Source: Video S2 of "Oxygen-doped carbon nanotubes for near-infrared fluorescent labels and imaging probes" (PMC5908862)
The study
The authors make oxygen-doped single-walled carbon nanotubes by treating a nanotube film with UV and ozone, coat them with PEG, and test them as near-infrared fluorescent labels in an immunoassay and as imaging probes in mice.

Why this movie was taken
It is one of three videos (S1-S3) of the digestive organs of a mouse given the nanotubes by mouth. The mice are hairless BALB/c nude females, 6-8 weeks old. Single panel: the body in grey (white-light image) with nanotube fluorescence overlaid in red to white-red, brighter meaning more signal. Excitation is 980 nm; emission is detected beyond about 1080 nm with an InGaAs camera, 200 ms exposure. The fluorescence shows where the probe is, not the organ walls; no organ is labelled in the frames. The oral dose, time after dosing, frame interval, scale and the difference between S1, S2 and S3 are not stated. Many frames are repeats (about 397 distinct of 1587).

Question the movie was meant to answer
After oral dosing, where is the fluorescence seen through the intact body, and what, if anything, happens to its shape, position and brightness over time?

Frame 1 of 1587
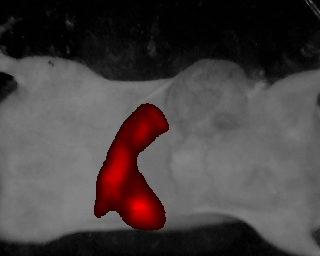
The animal is an intact, hairless mouse whose digestive tract holds swallowed, PEG-coated, oxygen-doped nanotubes. The gut is a muscular tube: the stomach stores and grinds a meal, then releases it in portions through the pylorus into the small intestine, where circular and longitudinal smooth muscle, paced by interstitial cells of Cajal and coordinated by enteric neurons, mix it and push it onward. The probe presumably travels within the lumen, since PEG-coated tubes this large should cross the epithelium poorly, so its fluorescence should outline the contents rather than the wall. Emission beyond about 1080 nm scatters little in tissue, which lets this be followed through skin and muscle. The movie can therefore test whether the contents are squeezed, displaced or diluted as the gut moves.

At the start, the probe is already confined to one stretch of the trunk, with none detected elsewhere above the display threshold. It fills a curved, branching band across the body: the strongest pool lies near one flank, a second, elongated pool lies mid-band, and a weaker one lies toward the far end. These probably represent stomach or adjoining bowel loops, overlapping in projection. Brightness also depends on depth, so the strongest pool may be shallower rather than fuller. One frame cannot show motility.

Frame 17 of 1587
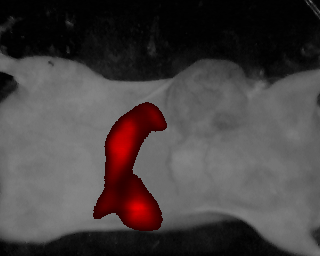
The gut wall is actively moving its contents with a narrowing that shifts toward the flank. The middle pool moves a little toward the far end, extends back toward the flank, and is then divided by a shallow waist. In the next views the narrowing lies nearer the branch, which leaves that stretch dim and thin while a pool gathers on the far side of it. A ring of circular muscle moving toward the flank would do this: contents it does not carry ahead slip back through its open centre into the relaxed stretch behind. Slow waves from the interstitial cells of Cajal probably time such contractions, but the unstated frame interval prevents matching a rate, and one passage cannot separate propulsion from mixing.

The flank pool keeps its place, although its brightest core shrinks by about a quarter, and the trunk outline hardly moves, so whole-body movement is an unlikely cause. That pool may lie in a quieter compartment, such as a storage region. A loop changing depth could account for some of the dimming, and which way is downstream remains unknown.

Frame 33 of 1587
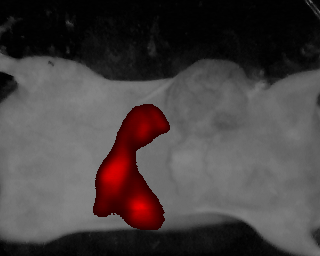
The gut wall now drives the middle pool back toward the flank, reversing its last displacement, while pinching the segment behind it. The pool slides back gradually at first. Then, late in the interval, a waist forms between it and the far end, the short side branch beside the flank pool widens, and a small new pool brightens on the far side of the waist. Filling on both sides is what a ring of contracting circular muscle would do: it raises local pressure and pushes contents into relaxed segments each way. The probe stays continuous through the waist, so the lumen is probably narrowed rather than closed.

This second reversal strengthens the mixing interpretation, since no net transport is evident yet. The flank pool keeps its place and brightness, so little of the returning material seems to enter it; it may be a separate loop overlapping in projection. Longitudinal muscle shortening or bending the loop could contribute to the shift, but would less readily explain the narrow waist.

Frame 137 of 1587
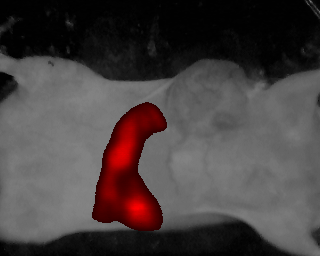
The gut wall settles into a rhythm of about one squeeze every eleven frames, some nine in this interval. In the clearer cycles a narrowing appears between the middle pool and the far end, then lies mid-band, then near the branch, so rings of circular muscle probably pass along the band toward the flank, as slow-wave pacing would allow. The pool is pushed toward the flank ahead of a ring and reappears toward the far end behind it, so its latest position is one phase of a cycle.

Only three or four separate views cover each cycle, so a faster rhythm running the other way cannot be fully excluded, but the smooth shift of the narrowing from one view to the next favours this direction.

The cycles are not a perfect exchange: the far tip dims while the branch starts to brighten. That would fit slow propulsion toward the branch mixed with backflow through incompletely closed rings. The flank pool keeps its place and regains its bright core, and the probe reaches no new region. Without a frame interval, the rhythm cannot be given in seconds.

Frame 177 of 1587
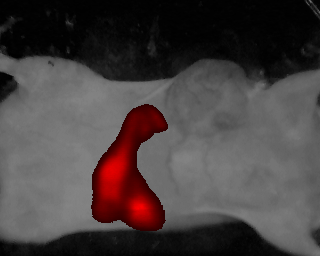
The gut wall runs through three or four further squeezes, and one of them can be followed from view to view: a waist first divides the middle pool, then lies nearer the branch, and then at the base of the band. A notch near the far end follows as the next cycle begins. A ring of circular muscle travelling from the far end toward the branch explains this order better than rings firing independently, because the narrowed segment shifts smoothly in successive views.

As each ring passes, contents collect on its flank side, and the segment behind it relaxes and refills. By the end a new narrowing has left a compact, bright pool toward the flank and a broad but dim far end. The branch becomes clearly larger and brighter, by about a third, while the tip fades slightly, so the waves probably shift some contents toward the branch even though much leaks back.

The flank pool keeps its place. The organ, and which end is the outlet, remain unknown.

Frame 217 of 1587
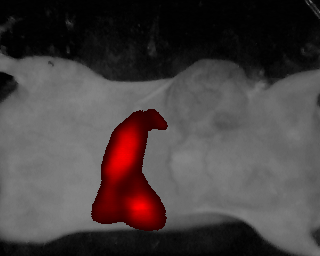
The gut wall passes three or four more rings toward the branch and ends with two contractions at once. The waist beyond the pool moves flankward and opens, and the contents spread back toward the far end. A notch then forms near the tip and gives way to a narrowing closer to the flank, and the sequence repeats. By the end the band is indented near the branch while a fresh notch reduces the far tip to a small, faint hook, so the middle pool is held between two narrowings.

The simplest reading is that a new circular-muscle ring starts beside the tip before the previous one has finished at the base, so the spacing between rings is about the length of the arm. Successive slow waves can coexist along a gut tube in this way, in stomach or intestine, so the pairing alone does not identify the organ.

The tip keeps dimming and the flank pool keeps its place. No probe appears beyond the tip, and if the waves run away from it, none would be expected there.

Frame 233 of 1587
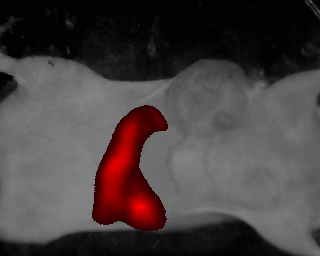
The gut wall completes the squeeze beside the tip, then relaxes and lets the contents spread along the whole band. The notch first deepens until the tip is joined only by a faint, narrow neck, with the middle pool lying on its flank side. It then opens, the tip refills, and the branch brightens and loses its indentation, so that stretch has probably relaxed while receiving contents from the arm.

A weaker cycle follows: the band broadens, notches slightly near the far end, and then narrows mildly mid-band. The order is again far end first and mid-band afterwards, as expected if each circular-muscle ring forms beside the tip and travels toward the branch. The shallow constrictions could still be separate rings.

Contents squeezed from the neck can move ahead toward the branch or escape back into the tip. The tip's refilling shows that at least some of the displacement is reversible. The flank pool keeps its place and no probe appears beyond the tip.

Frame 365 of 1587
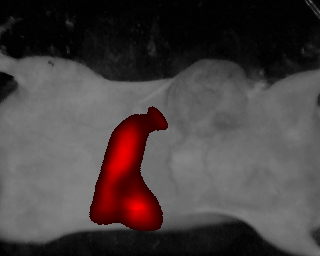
The gut wall drives about a dozen rings along the band, and several show clearly which way they travel. A deep waist mid-band first isolates a small pool on its far side and then moves nearer the branch, while a new notch opens the next cycle beside the tip. Later, a notch beside the tip is followed in successive views by a waist partway along the arm and then one closer to the flank. Circular muscle contracting in sequence from tip to branch would produce this, at the same steady rhythm as before.

As a ring advances, the pool ahead of it is pressed toward the branch, and the segment behind it widens and refills, so some contents probably slip back through the ring's open centre. The pool left on the tip side therefore looks stranded for a moment and rejoins when the ring passes.

The interval ends with another notch beside the tip. The flank pool keeps its place with a slightly larger bright core, the branch has become fuller on average, and no probe appears beyond the tip.

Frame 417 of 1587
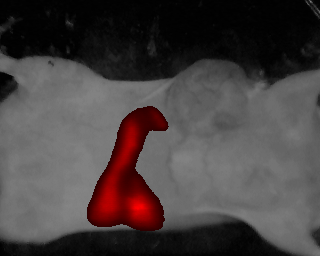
The gut wall passes four or five stronger rings along the arm, and the branch gains contents as they arrive. The notch beside the tip opens, and a waist near the arm's base splits the middle pool. The next notch beside the tip becomes a taper of the outer arm, with a compact, bright pool on its flank side, and then a waist nearer the branch. The last ring likewise moves from the outer arm toward the base.

This sequence suits circular muscle closing progressively toward the branch and pushing material ahead of it. The arm refills after each ring, so a good part leaks back or is supplied again, but the exchange is unequal: the branch becomes about two-fifths brighter and distinctly wider, while the outer arm dims. That net shift was hard to see over a single cycle and favours propulsion toward the branch together with mixing.

The branch probably acts as a compliant receiving space. The neighbouring flank pool keeps its place, and no probe appears beyond the tip.

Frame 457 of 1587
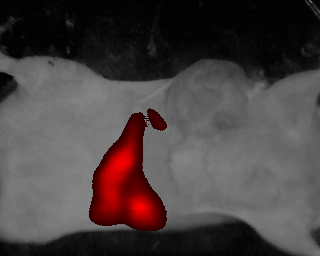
The gut wall now squeezes the outer arm hard enough almost to separate the tip from the rest of the contents. Four strokes follow at the established rhythm: each begins at the neck beside the tip, runs into the outer arm and then gives way to refilling, and the last leaves only threshold-level probe in the neck. Signal that faint means the lumen there is nearly emptied of probe, but does not prove that it is sealed.

The middle pool gathers on the flank side of each stroke and becomes broad and bright, so the rings probably push most of the contents toward the branch. Each refill restores less of the tip, which falls to about two-thirds of its earlier signal. A loop bending or moving deeper could also dim the neck, but the repeated starting point suggests a segment where strong contractions begin.

The tip may therefore lie on the upstream side of these waves rather than beyond an outlet, although a sphincter at the neck remains possible. The flank pool keeps its place.

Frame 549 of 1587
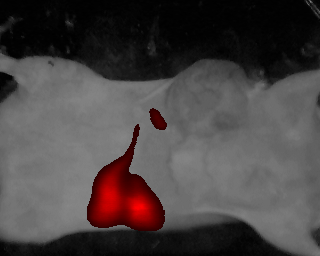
The gut wall empties the outer arm over about eight rings, and the probe breaks apart and rejoins several times before the tip stays separate. At first the neck clears and refills. Then one ring pinches the arm in the middle, leaving a hook of probe, tip and outer arm together, cut off from a blunt pool nearer the branch. In the next view the narrowing has moved to the arm's base and the outer arm has refilled, and after that the neck clears again. A ring travelling from tip to branch, followed by the next, explains this order.

Fewer contents return after each ring. By the end most of the outer arm has lost its probe, the branch is broad and bright, and only a thin thread extends into the relaxing arm. The display level does not change, so this loss is real in projection, although depth could contribute.

The tip holds a shrinking remnant and no probe appears beyond it. The net transfer is therefore into the branch, as propulsion away from the tip would give. The flank pool keeps its place.

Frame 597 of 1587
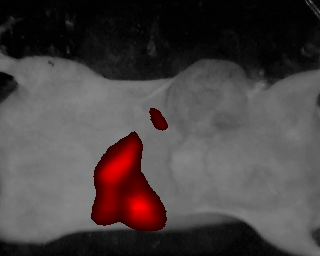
The gut wall squeezes and refills the arm about four more times, yet the tip stays cut off throughout. After each ring passes toward the branch, a thin thread or pointed cone re-enters the arm and swells, then shortens and falls back as the next ring arrives. The branch brightens as the arm collapses and dims as it refills, so the two are probably connected parts of one lumen.

The gap now outlasts the individual squeezes. The segment beside the tip may be holding tone, may be collapsed because little content returns to it, or may hold probe below the display threshold. Refilling from the branch side shows that backflow continues, but it no longer reaches the tip.

The tip swells and shrinks at nearly the same rhythm as the arm, although no visible probe links them. This suggests that the wall there is still paced with its neighbour, or is tugged by it, rather than lying inert. The flank pool keeps its place, and no probe appears beyond the tip.

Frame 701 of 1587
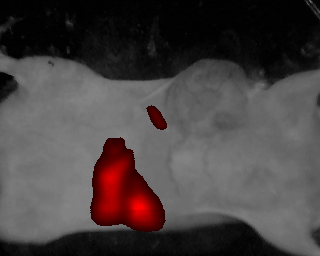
The gut wall keeps cycling, with about nine rings passing toward the branch, and the outer arm is left almost empty. In the relaxing phase a thin thread repeatedly reaches back toward the tip, once coming very close to it, and faint flecks briefly appear in the gap. The gap therefore probably holds probe near the detection limit. A small exchange with the tip is possible but unproven.

The arm's blunt outer end then broadens into a second pocket on the side away from the tip. It is briefly brighter than the tissue linking it to the arm, shrinks to a spike, and widens again, while arm and branch go on exchanging contents. This may be a neighbouring loop filling, or a relaxed bulge of the same chamber as the arm bends, since projection hides the connection.

The pocket changes with the same squeezing, which favours gut that is continuous with the arm or pressed against it. The flank pool keeps its place, the tip pulses without lasting change, and no probe appears in a distant region.

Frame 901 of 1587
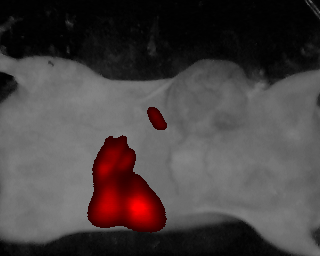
The gut wall continues its rhythm for some eighteen cycles, still with the narrowing reaching the branch last, and holds most of the moving contents in the branch. The middle pool stretches outward along the arm and falls back repeatedly, leaving the arm broad but dim. The branch reaches its fullest state late in the interval, when a waist deepens at the arm's base, probably where circular muscle contracts. Probe then brightens again above that waist, so part of the arm is refilling.

The second pocket persists as a strand alongside the arm. The dim furrow between the two keeps reappearing, which favours two adjacent lumens over a brief bulge of one chamber, although an oblique contraction or wall fold could also split the signal.

The isolated tip shrinks and recovers without visible inflow. The flank pool keeps its place while its brightest core grows by about 15%. Material entering it, a shift toward the skin, or overlap with the filling branch could each explain that, so it should not be read as gain in amount.

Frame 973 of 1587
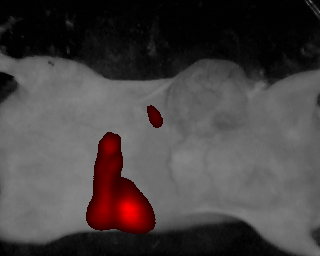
The gut wall now lets some contents return from the branch into the arm: the branch dims, the arm's main strand brightens, and probe reappears farther out along it. The usual rhythm continues, with a waist at the arm's base and an outer end that alternates between a knob and a broader shape. The strand on the side away from the isolated tip lengthens, shortens and fades, which may mean that a neighbouring lumen is exchanging contents, collapsing, or sliding behind the arm.

In the last view the arm is suddenly long and slim around a small pool at its outer end. The flank pool has shifted toward the tail in the same view, the tip less so. Smaller tailward jumps of the flank pool, each lasting one view, occur earlier and are often shared by the tip. A breath, with the diaphragm pushing the upper abdominal organs tailward, is the likeliest cause of the shift, so the slim shape need not be a contraction.

The flank pool stays bright throughout. No probe appears farther on.

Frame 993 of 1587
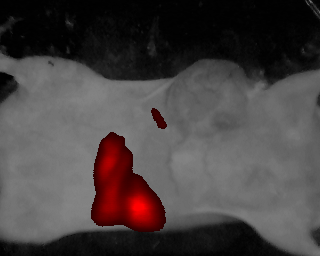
The upper abdominal organs spring back at once from their brief displacement: in the very next view the flank pool has returned to its former place and the arm is broad again, which fits a breath better than slow relaxation of muscle. Two smaller tailward shifts, each shared by the flank pool and the tip, follow within this short interval.

Underneath, the gut wall goes through roughly two more cycles. The arm's pool lies along the middle, on the side away from the isolated tip, beside a dimmer strip. That strip narrows to a knob and refills. A waist forms at the arm's base as the branch dims, then opens, leaving a continuous streak from branch to arm. Circular muscle probably contracts and relaxes at the base while material shuttles through it.

The furrow returns as the arm broadens, so the near-loss of the side strand was temporary and is not evidence that it emptied onward. The tip ends smaller, but it pulses like this in other cycles. The flank pool stays bright, and no probe appears in a new region.

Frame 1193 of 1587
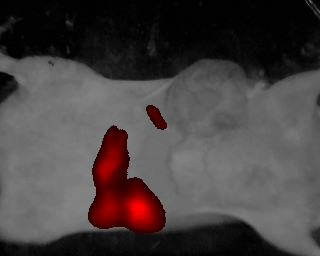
The gut wall narrows at the arm's base and then keeps that narrowing across many cycles. Early in the interval the streak joining arm and branch still brightens and dims. Later a dim waist is present in every view, leaving one pool in the arm and another in the branch. Signal in the waist stays well below that of either pool, often near half, through many squeezes. Circular muscle there may be holding tone, so that the two segments partly separate, but a fold or two loops meeting in projection would look similar.

The rhythm persists at a slightly shorter period. Near the branch the narrowing still runs toward the branch's end, but within the arm the weaker fluctuations seem to run outward, so the single direction seen earlier is no longer clear.

The arm holds mainly one oblique pool, without the earlier clear furrow, which weakens the two-lumen reading. The isolated tip slowly brightens, by about a quarter, with no visible inflow. The flank pool stays bright and makes brief tailward shifts that fit breaths. No probe appears farther on.

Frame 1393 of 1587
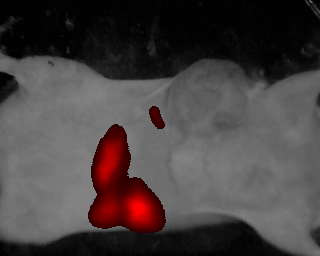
The gut wall holds the waist at the arm's base while more contents collect in the arm and less remain in the branch. About eighteen cycles pass. In several the outer end narrows to a short knob while the branch brightens a little, and then the arm widens and brightens again. The waist becomes slightly less dark at times but never fills to the level of the pools, so sustained tone, or a fixed bend or overlap, fits better than a contraction that fully opens and closes.

Over the interval the arm's pool becomes about a tenth brighter and its outer end fills, while the branch dims slightly. Since the arm lengthens outward again, the earlier transfer into the branch was not permanent. Material may have returned through the narrow base, or the arm may now lie shallower.

The arm keeps one main pool, further weakening the two-lumen reading. The flank pool and isolated tip repeatedly shift tailward for single views and return, which fits breathing better than local motility. The tip rounds, then ends smaller, and no onward delivery is visible.

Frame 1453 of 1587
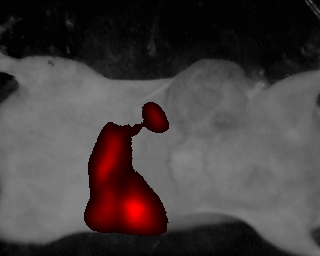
The gut wall changes its contents only modestly here, and the striking reconnection of arm and tip is not an outlet opening. Arm, branch, flank pool and tip first slim together as the faintest displayed signal is raised by nearly half, and then enlarge together as it falls to about half of its original level. The thin neck now seen is mostly fainter than the earlier cutoff, so it could have held probe unseen before this, in a narrow or deeper lumen linking arm to tip.

The isolation of the tip over the preceding cycles therefore meant little probe in the neck, not necessarily a closed lumen. The broad margins of the flank pool and branch also appear here only because fainter signal is shown.

Real motility probably continues inside the arm: its outer end changes from pointed to blunt as the pool spreads outward, and later the pool becomes slimmer while a faint streak from the branch reaches the arm's base. That suits mild squeezing and exchange through a narrow base. The flank pool's core stays bright, and delivery beyond the tip remains unproven.

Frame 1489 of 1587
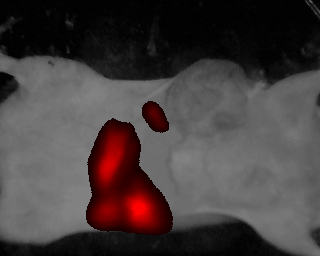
The gut wall runs through about three cycles of its rhythm, exchanging contents within the arm and branch, while the thin probe-filled neck to the tip disappears. In the clearest squeezes the outer end narrows or an indentation forms partway along the arm, the pool lies compactly near the base and the branch brightens. The arm then widens and its pool lengthens outward. Circular muscle contracting and relaxing explains this exchange, but the views do not show a ring moving consistently in one direction. The arm ends broad and well filled, with a dimmer branch.

The neck first thins and breaks, then persists as a shrinking stub on the arm, and is gone just as the arm swells. The display cutoff now stays constant, so it cannot explain this loss. The neck probably narrowed, emptied back into the arm, or moved deeper.

The tip slims a little and remains. The flank pool keeps its place and bright core. No probe appears beyond the tip, so delivery onward remains unproven.

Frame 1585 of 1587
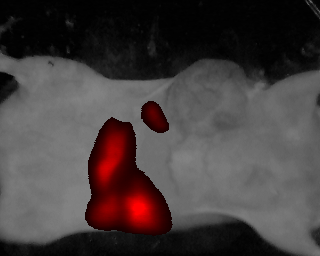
The gut wall completes some nine more mild cycles without further net change. The arm slims while its pool stretches into a streak leading toward the branch, the outer end dims as the pool becomes compact, and then the pool lengthens outward again as the arm widens. At times a slight narrowing appears partway along. Squeezing and refilling through a partly open base explain this. The tip stays separate, still pulsing slightly, and the neck does not reform.

Across the movie the wall keeps one nearly constant rhythm while its effect changes. For roughly the first half, rings ran from the tip toward the branch, the outer arm and tip lost probe and the branch gained it, as propulsion away from the tip would give. Later the arm partly refilled behind a persistent waist, and the direction became unclear.

If the rings ran as they appear, the tip lies upstream of the arm, as in a bowel loop running toward the flank. An antrum emptying toward the tip would need waves the other way, so retrograde gastric waves are the alternative. The frames cannot decide, and the contraction rate remains unknown.

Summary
A mouse's gut wall mixes and moves swallowed contents by contracting circular and longitudinal smooth muscle, normally paced by interstitial cells of Cajal and tuned by enteric neurons. The nanotube probe presumably stays in the lumen, so its outline reports the contents. At frame 1 it fills one continuous curved band, with a bright pool at the flank. The arm then narrows and relaxes at a nearly constant rhythm, about one cycle every 11 frames throughout. Until about frame 900 each narrowing appears first beside the tip and last near the branch, as a contraction travelling toward the branch would. The effect is uneven: the outer arm is almost emptied by about frame 650, the tip loses about two-thirds of its signal by about 500-600, and the branch signal rises about two and a half times by about 800. The tip separates and rejoins several times between 466 and 529, then stays separate from 532. From about 900 the arm partly refills, a waist persists at its base, and the direction becomes unclear. The thin neck seen at 1453 appears because the display cutoff was lowered; its loss by 1465 occurred at a constant cutoff. Propulsion toward the branch with much backflow fits best. Real elapsed times are unknown.

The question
The movie answers this partly. The fluorescence is clearly seen through the intact body, confined to one stretch of the trunk. Its shape and internal brightness change rhythmically, and probe is redistributed from the tip and outer arm into the branch (frames 1-800), then partly back into the arm. The flank pool keeps its place apart from brief tailward jumps, often shared with the tip, which fit breaths (largest at 973). It is not constant in brightness: its bright core grows by about half over the movie and increasingly saturates. No probe appears in a new, more distant region, so transit out of this stretch is not shown. The organ is not identified. Brightness cannot be read as amount, because depth, overlap, saturation and a display cutoff that changes between 1417 and 1453 all affect it.

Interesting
First, the direction of the narrowing argues against a simple antrum emptying at the tip. Either the tip is the upstream end of a bowel loop, or the waves are retrograde. Confidence is moderate in the apparent direction, since only about three or four views cover a cycle and undersampling could reverse it, and low in the organ. The true frame interval would help: mouse antral slow waves come about 12 s apart, but jejunal ones about 38 per minute (PMC9223402), and intestinal segmentation runs near 0.4 Hz under anaesthesia and 0.8 Hz awake (PMC7966380). Roughly 145 cycles would therefore last about half an hour in stomach but a few minutes in small intestine.

Second, the flank pool keeps its place while the neighbouring arm contracts. In Video S3, a similar view, a flank pool also stays put while other pools move beside it. It could be the storage part of the stomach next to active bowel or antrum. Confidence is moderate in the quiet-versus-active contrast and low in the anatomy. Dissection or contrast CT would identify both, and atropine should suppress the arm's cycles if they are cholinergic.

Third, the separated tip keeps pulsing at nearly the arm's rhythm. Its wall may still be paced with the arm, or it may be moved passively by it. Confidence is high in the shared rhythm and low in the cause. Timestamped imaging from two angles, with raw intensities and luminal pressure recording, could separate these and show whether any contraction delivers material.

